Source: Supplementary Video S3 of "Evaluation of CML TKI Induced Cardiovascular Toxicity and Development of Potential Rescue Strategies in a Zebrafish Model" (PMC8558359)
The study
The authors treat zebrafish embryos with tyrosine kinase inhibitors (TKIs) used or being developed for chronic myeloid leukemia, and examine body morphology, blood vessels and blood circulation to evaluate possible cardiovascular toxicity of each drug.

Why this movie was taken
It is one of a set of live videos of circulation, one per treatment. The label in the frame reads nilotinib (20 µM). Drug was added at 2 days post fertilization (dpf), when the main trunk vessels have formed and blood is already circulating, and embryos were examined at 4 dpf. The line is probably Tg(kdrl:EGFP), with GFP in endothelial cells, but this is a single-panel, transmitted-light colour view of part of the body from a stereo zoom microscope; no fluorescence is shown. Vessels are not labelled. DMSO-treated embryos were the negative control in the study and are not in this file. Frame interval, real duration and scale are not stated, and no clock or scale bar is printed.

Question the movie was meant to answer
What is the state of blood circulation in an embryo treated with this drug?

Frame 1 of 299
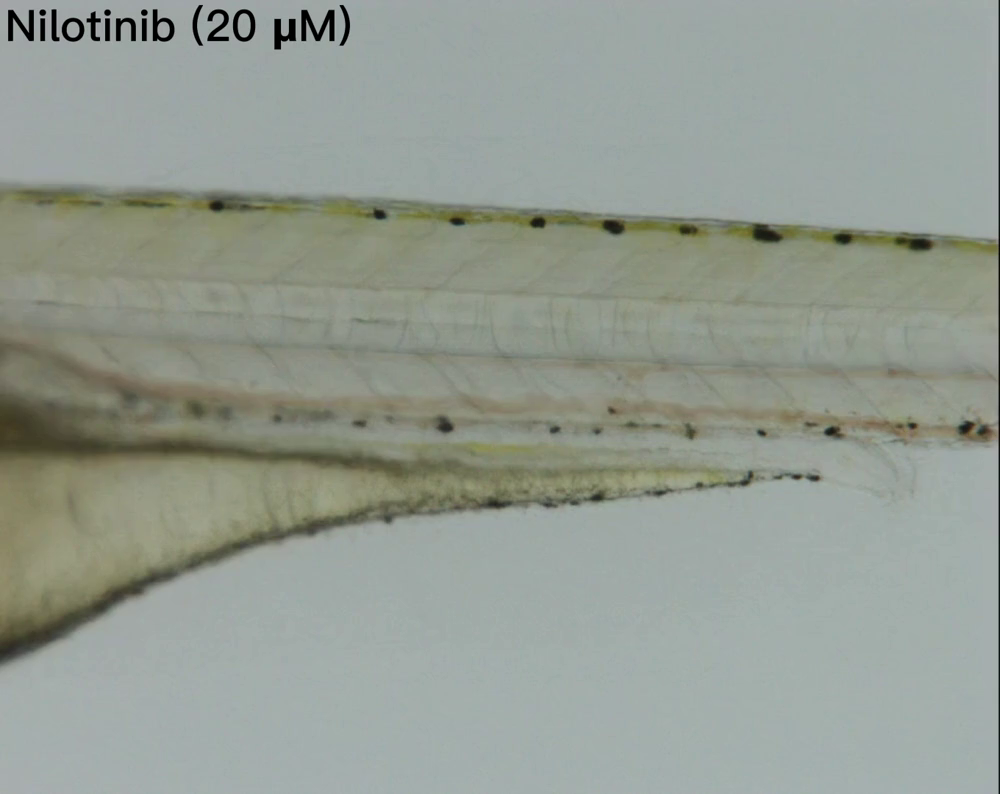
This is the trunk of a 4 dpf zebrafish, seen from the side with the head toward the yolk end. The notochord runs beneath the dorsal muscle, and the gut and tapering yolk extension lie ventrally, ending near the vent. Normally the heart, out of view here, drives erythrocytes tailward through the dorsal aorta beneath the notochord. Blood passes through intersegmental vessels between the muscle blocks and returns headward in the posterior cardinal vein below the aorta.

Nilotinib blocks BCR-ABL, but it also inhibits other kinases, including KIT, PDGFR and DDR1, and in patients it is linked to arterial occlusive disease. Because dosing began after the trunk vessels had formed, the test is mainly whether the heart and existing vessels keep working.

The embryo has kept a straight trunk with regular muscle segments and a clear notochord, and no gross swelling is evident in this region. Haemoglobin tints the axial vessel region red between the notochord and gut, so erythrocytes are present there. The aorta and vein are hard to separate in this view, and the dark spots along them are mostly melanophores. Stalled blood would look red too, so flow can only be judged from cell movement in later frames.

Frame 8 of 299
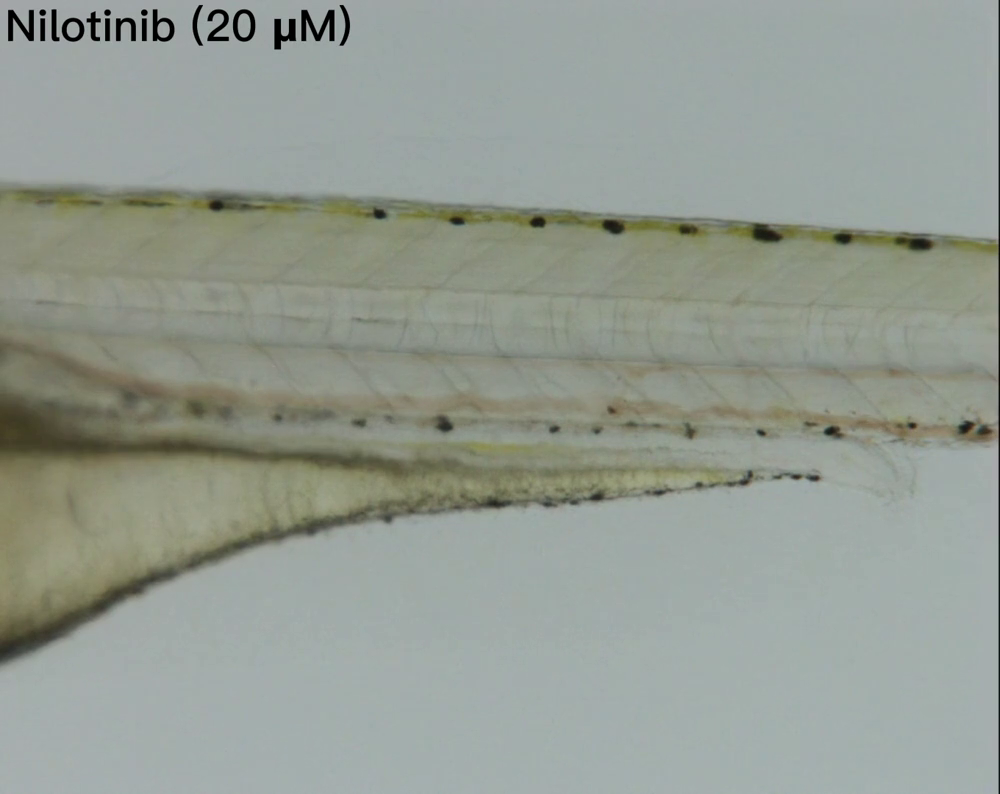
Erythrocytes in the axial vessels give a first, weak sign of movement. Over this short interval the embryo holds its posture, and the tint pattern of the blood column toward the vent shifts slightly headward. Nearer the yolk the column shows no shift, so I cannot yet follow one group of cells along a vessel. The lumen neither empties nor balloons.

One refinement to the earlier note: toward the tail the blood separates into two tracks. The thin upper one, just under the notochord, is probably the dorsal aorta, and the thicker lower one, near the melanophores, is probably the posterior cardinal vein. The shift is in the lower track and headward, the direction expected of venous return. Opposite movement in the two would show that the circuit is running; the aorta is too faint here to tell.

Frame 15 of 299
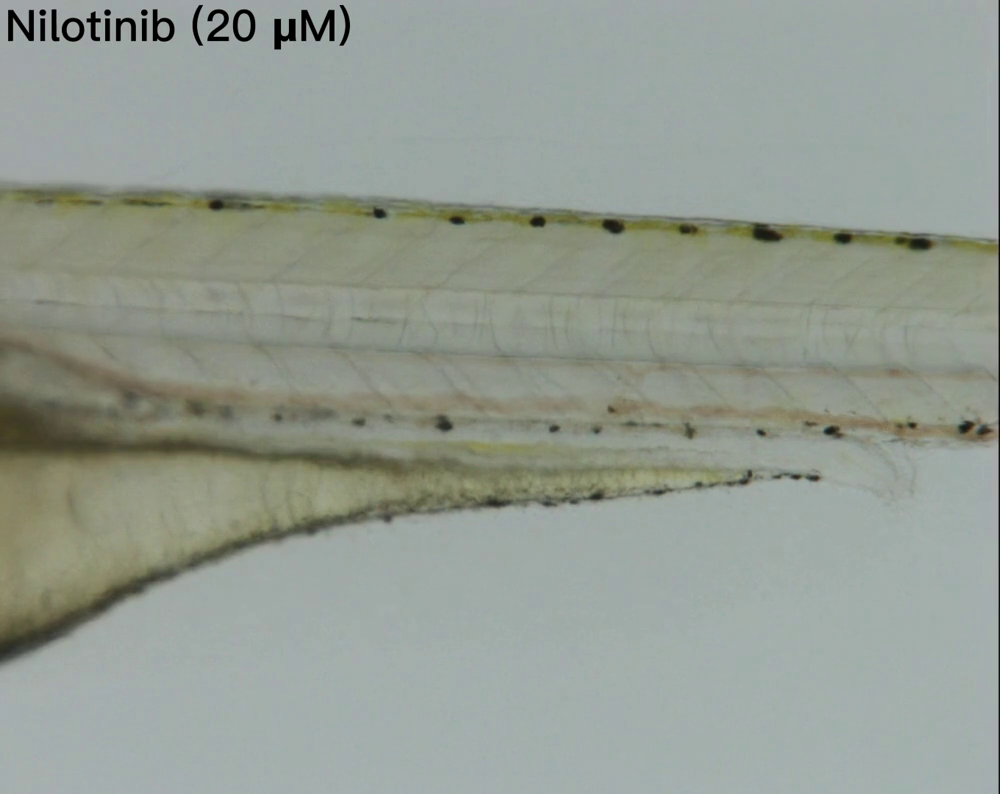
Erythrocytes in the probable cardinal vein are drifting headward above the rear yolk extension. The step in this interval alone is small, but it continues the shift seen since the start, and over both intervals together patches of haemoglobin tint move at roughly one muscle segment every 30 frames. The muscle between the two vessels shows no such drift, so this is blood moving inside the vein and not the embryo sliding. A packed, stationary column should keep its pattern.

The vein does not empty, balloon or develop a lasting gap, so what leaves headward is being replaced from the tail. Nearer the yolk the tint is smoother and I cannot yet follow it. The probable aorta shows no resolvable movement, and the muscle is quiet.

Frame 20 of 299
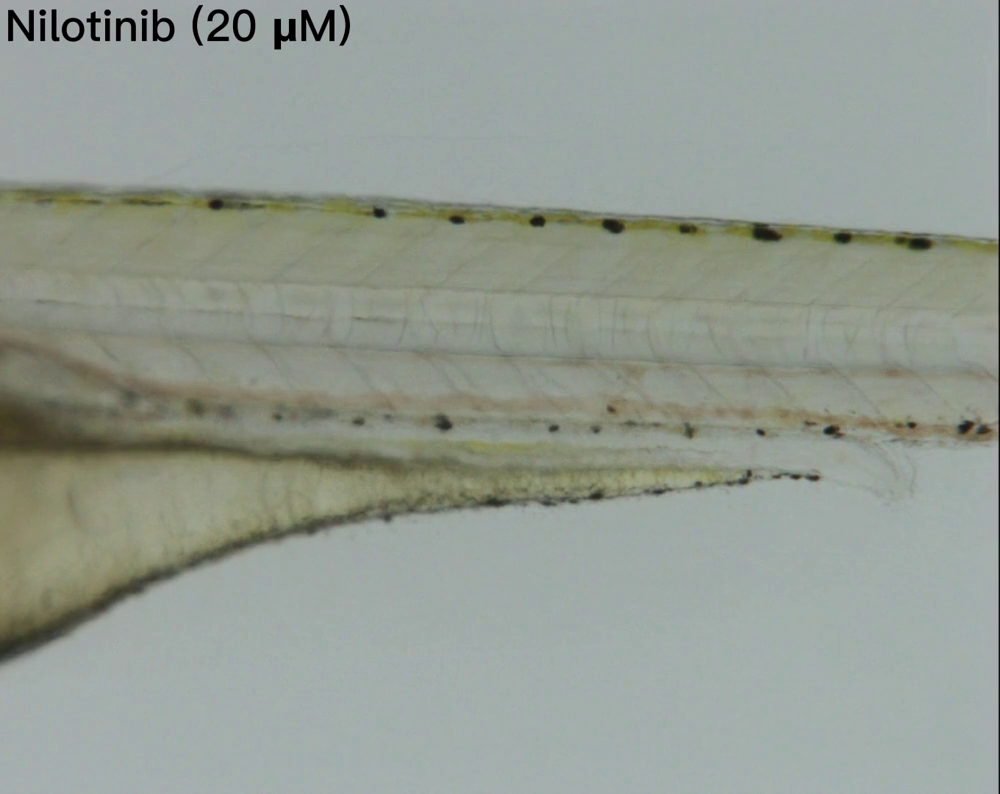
Erythrocytes continue headward in the probable cardinal vein: between the vent and the rear yolk extension, denser and paler stretches of blood shift the same way as before. Nearer the gut the same drift is only suggested. The probable aorta keeps its faint haemoglobin tint without resolvable movement, so for now the evidence for flow is venous.

One small, very dark reddish-brown spot at the upper edge of the vein, above the rear part of the yolk extension, stays fixed. It is far darker than the whole blood-filled vein beside it and nearly as dark as the melanophores, so it is probably a pigment cell and not a clot. For a short stretch just headward of it the blood tint is only about half as strong as on either side; the vein may run deeper there or be partly covered. Blood is not piling up on the tail side.

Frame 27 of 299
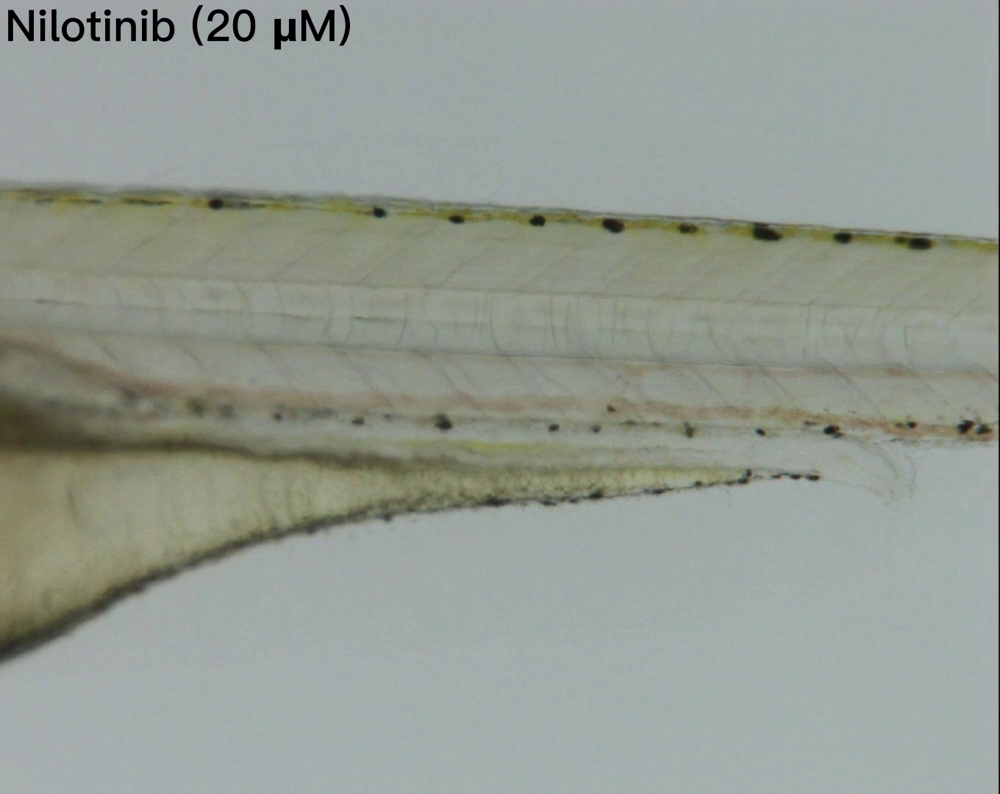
Erythrocytes keep moving headward in the probable cardinal vein. Patches of haemoglobin tint shift in that direction both toward the vent and, now more clearly, in the stretch leading up to the arch over the gut, while the vein stays filled. A column that keeps moving one way over several intervals fits venous return, not sloshing to and fro. Beneath the vein, the wall between gut and yolk has begun to dip very slightly toward the yolk, probably slow gut movement.

The intersegmental vessels remain unread. In zebrafish their erythrocytes often pass nearly in single file, and these vessels should run along the oblique boundaries between muscle blocks. Those boundaries carry a faint brownish tint in places, but no cell visibly crosses them. That is not evidence that they are empty or blocked, since single cells may be below what this magnification resolves.

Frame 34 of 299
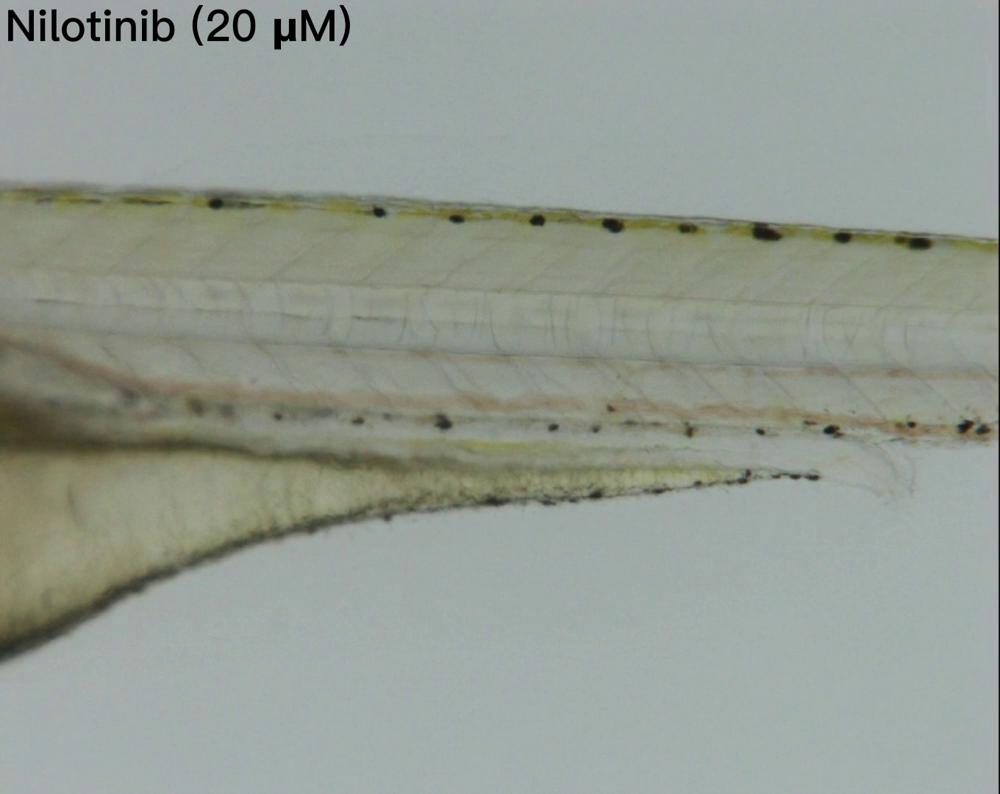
Erythrocytes continue headward in the probable cardinal vein, most clearly above the rear yolk extension; nearer the gut this interval alone is too faint to read. Below the arch, the border between gut and yolk dips a little further toward the yolk, a slow change that suggests gut-wall movement. The heart is out of view, but blood that keeps travelling one way needs a pump behind it, so the heart is probably beating.

The probable aorta is much fainter than the vein, and above the yolk extension it appears only as weak patches of haemoglobin tint under the notochord. The study's DMSO embryo looks much the same: its aorta is also fainter than its vein and similar in width and tint to this one. The faint aorta is therefore normal for this view, not a sign of nilotinib narrowing or emptying it.

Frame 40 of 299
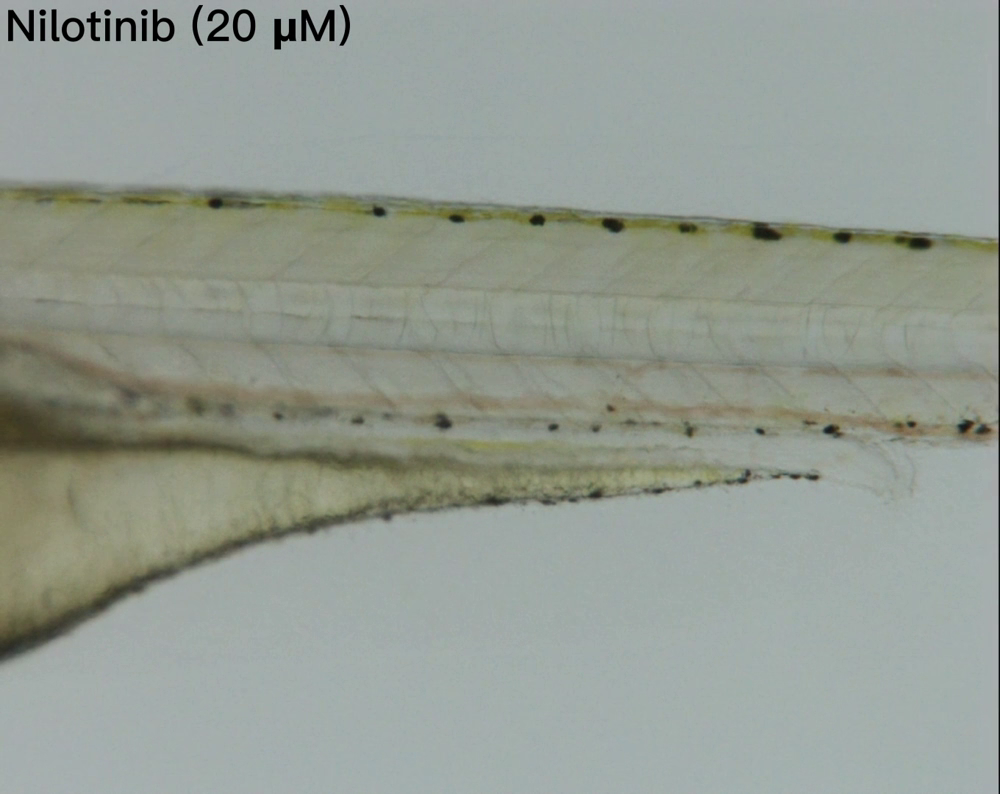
Erythrocytes are still moving headward in the probable cardinal vein. The step in this interval alone is small, but since the start of the movie the same drift has accumulated: blood passes about one muscle segment every 17 frames nearer the gut and about one every 30 frames toward the vent. Tributaries joining along the way could make the column faster toward the heart. In the probable aorta the tint may be drifting tailward, but it is too faint to rely on.

The dark spot at the vein's upper edge is still in the same place, and patches of blood move headward on both sides of it, so it is not blocking the vein. Below the arch, the gut's border with the yolk is near its deepest dip, so the gut wall is slowly changing shape while the trunk muscle stays quiet.

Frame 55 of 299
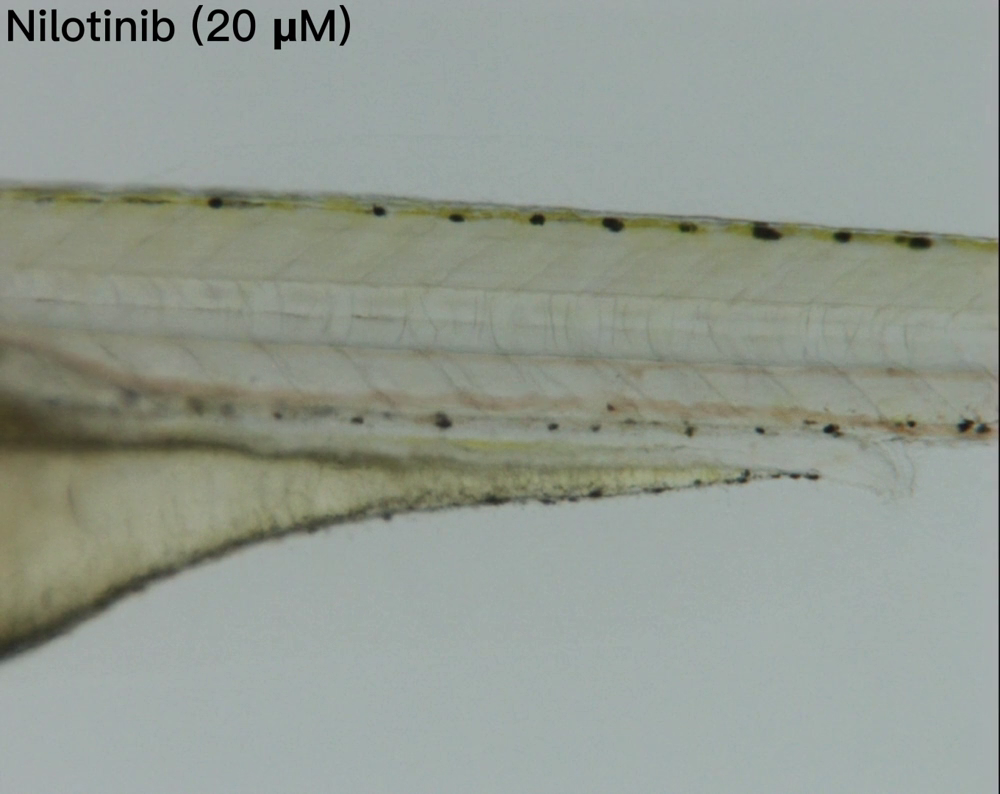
Erythrocytes stream steadily headward in the probable cardinal vein. In the stretch behind the arch, streaks of denser and paler blood can be followed over this interval at about one muscle segment every 18 frames, and toward the vent more slowly. By the end a paler stretch stands out above the rear yolk extension, so the cells travel as loose groups with thinner blood between them. Such clumping makes the flow traceable and can occur when flow is slow, though uneven return from side branches could also cause it.

Healthy-looking tissue would not by itself have proved this, since zebrafish embryos can survive several days without circulation [PMC7554775]. Here the evidence is the moving blood itself. The border between gut and yolk stays dipped below the arch, and the dip now reaches slightly further tailward, as a slow gut wave would.

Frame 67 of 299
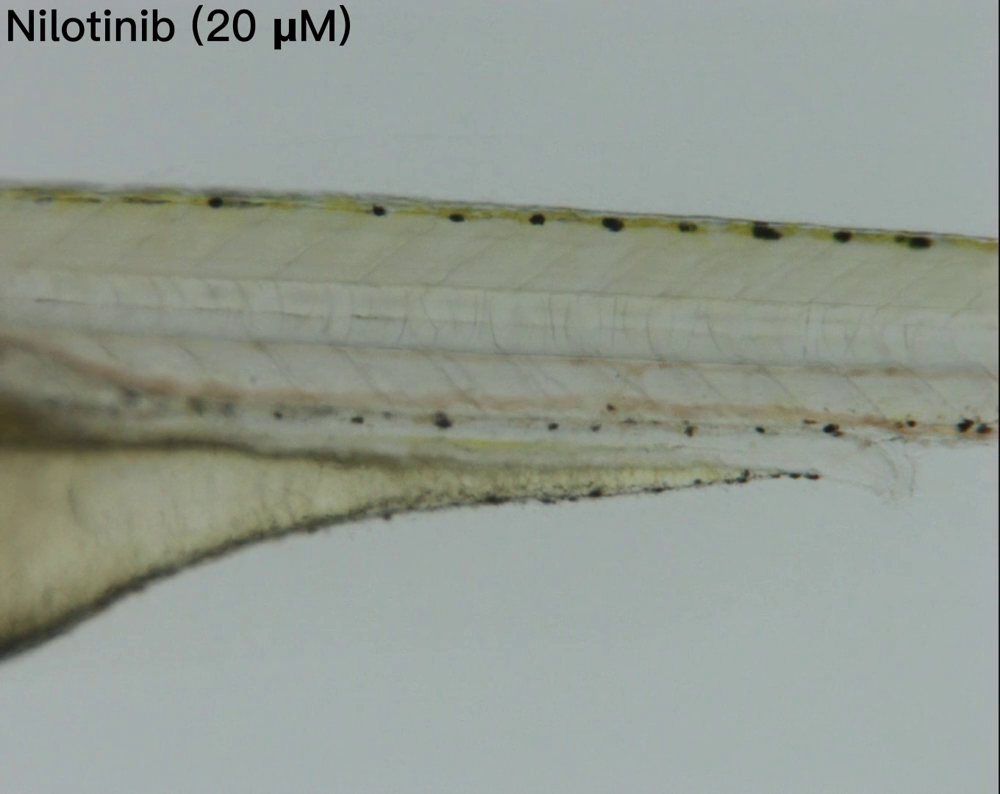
Erythrocytes in the probable cardinal vein move headward as separate groups: above the rear yolk extension a paler stretch between two denser ones advances about a third of a muscle segment while the melanophores just below hold nearly still. Behind the arch, redder and paler patches also shift headward. A packed, stationary column would keep its pattern, and a to-and-fro column would bring the patches back, so this is net venous return.

The pale stretch is still tinted, so the vein never empties; the blood is just less densely packed there. Uneven packing is common in venous blood and is easier to see when flow is slow. The probable aorta shows no resolvable movement, and the dark spot at the vein's edge is unchanged.

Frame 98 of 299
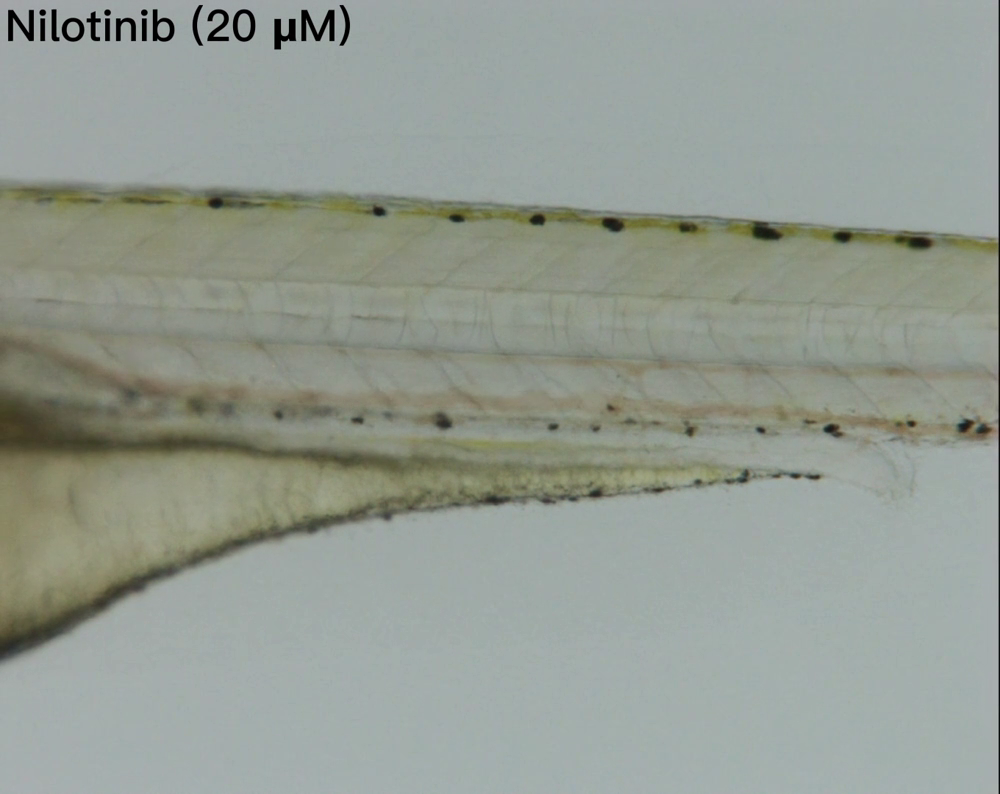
Erythrocytes in the probable cardinal vein are clearly carried headward. The pale stretch between two dense groups travels more than one whole muscle segment over this interval, from above the rear yolk extension to just short of the fixed dark spot, while the muscle boundaries above stay put. Nearer the gut, streaks of denser blood move faster, about one segment every 18 frames. The movement is one-way throughout, which rules out stasis and simple sloshing, although pulses within it cannot be resolved.

The vein keeps its width and refills behind each group, so inflow from the tail matches outflow toward the heart. The same patchiness cannot be followed in the study's DMSO embryo, whose vein looks evenly tinted. Blood here may be slower or more clumped than in the control, but faster control flow could simply be too quick to trace. The probable aorta is unresolved.

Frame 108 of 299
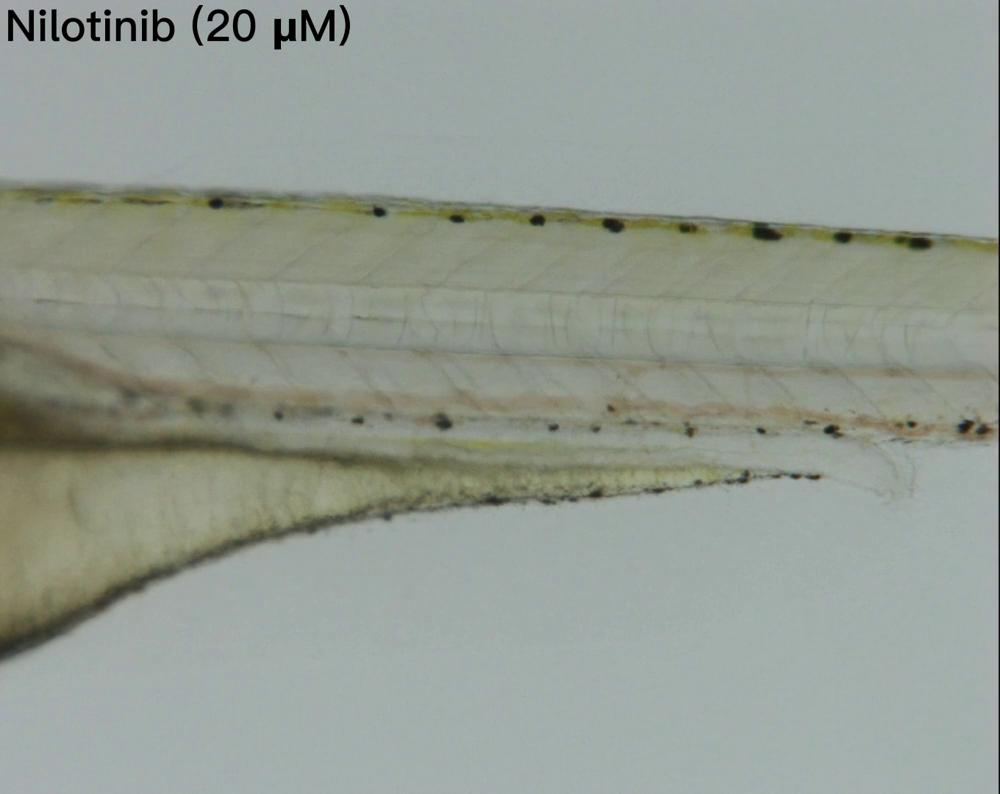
Erythrocytes keep moving headward in the probable cardinal vein. The pale stretch followed in the previous notes now reaches the tail side of the fixed dark spot and fades as denser blood closes in behind it. Behind the arch, blood patches still shift headward, so the smoother tint there at the end is the column changing as it passes, perhaps helped by compression.

The dark spot itself does not move, and blood continues on its headward side, so cells are passing beside it. The vein stays filled, with no sign of blood backing up on the tail side. The probable aorta shows no resolvable change. Below the arch, the border between gut and yolk is lifting back from its earlier dip, so the slow gut movement continues independently of the blood.

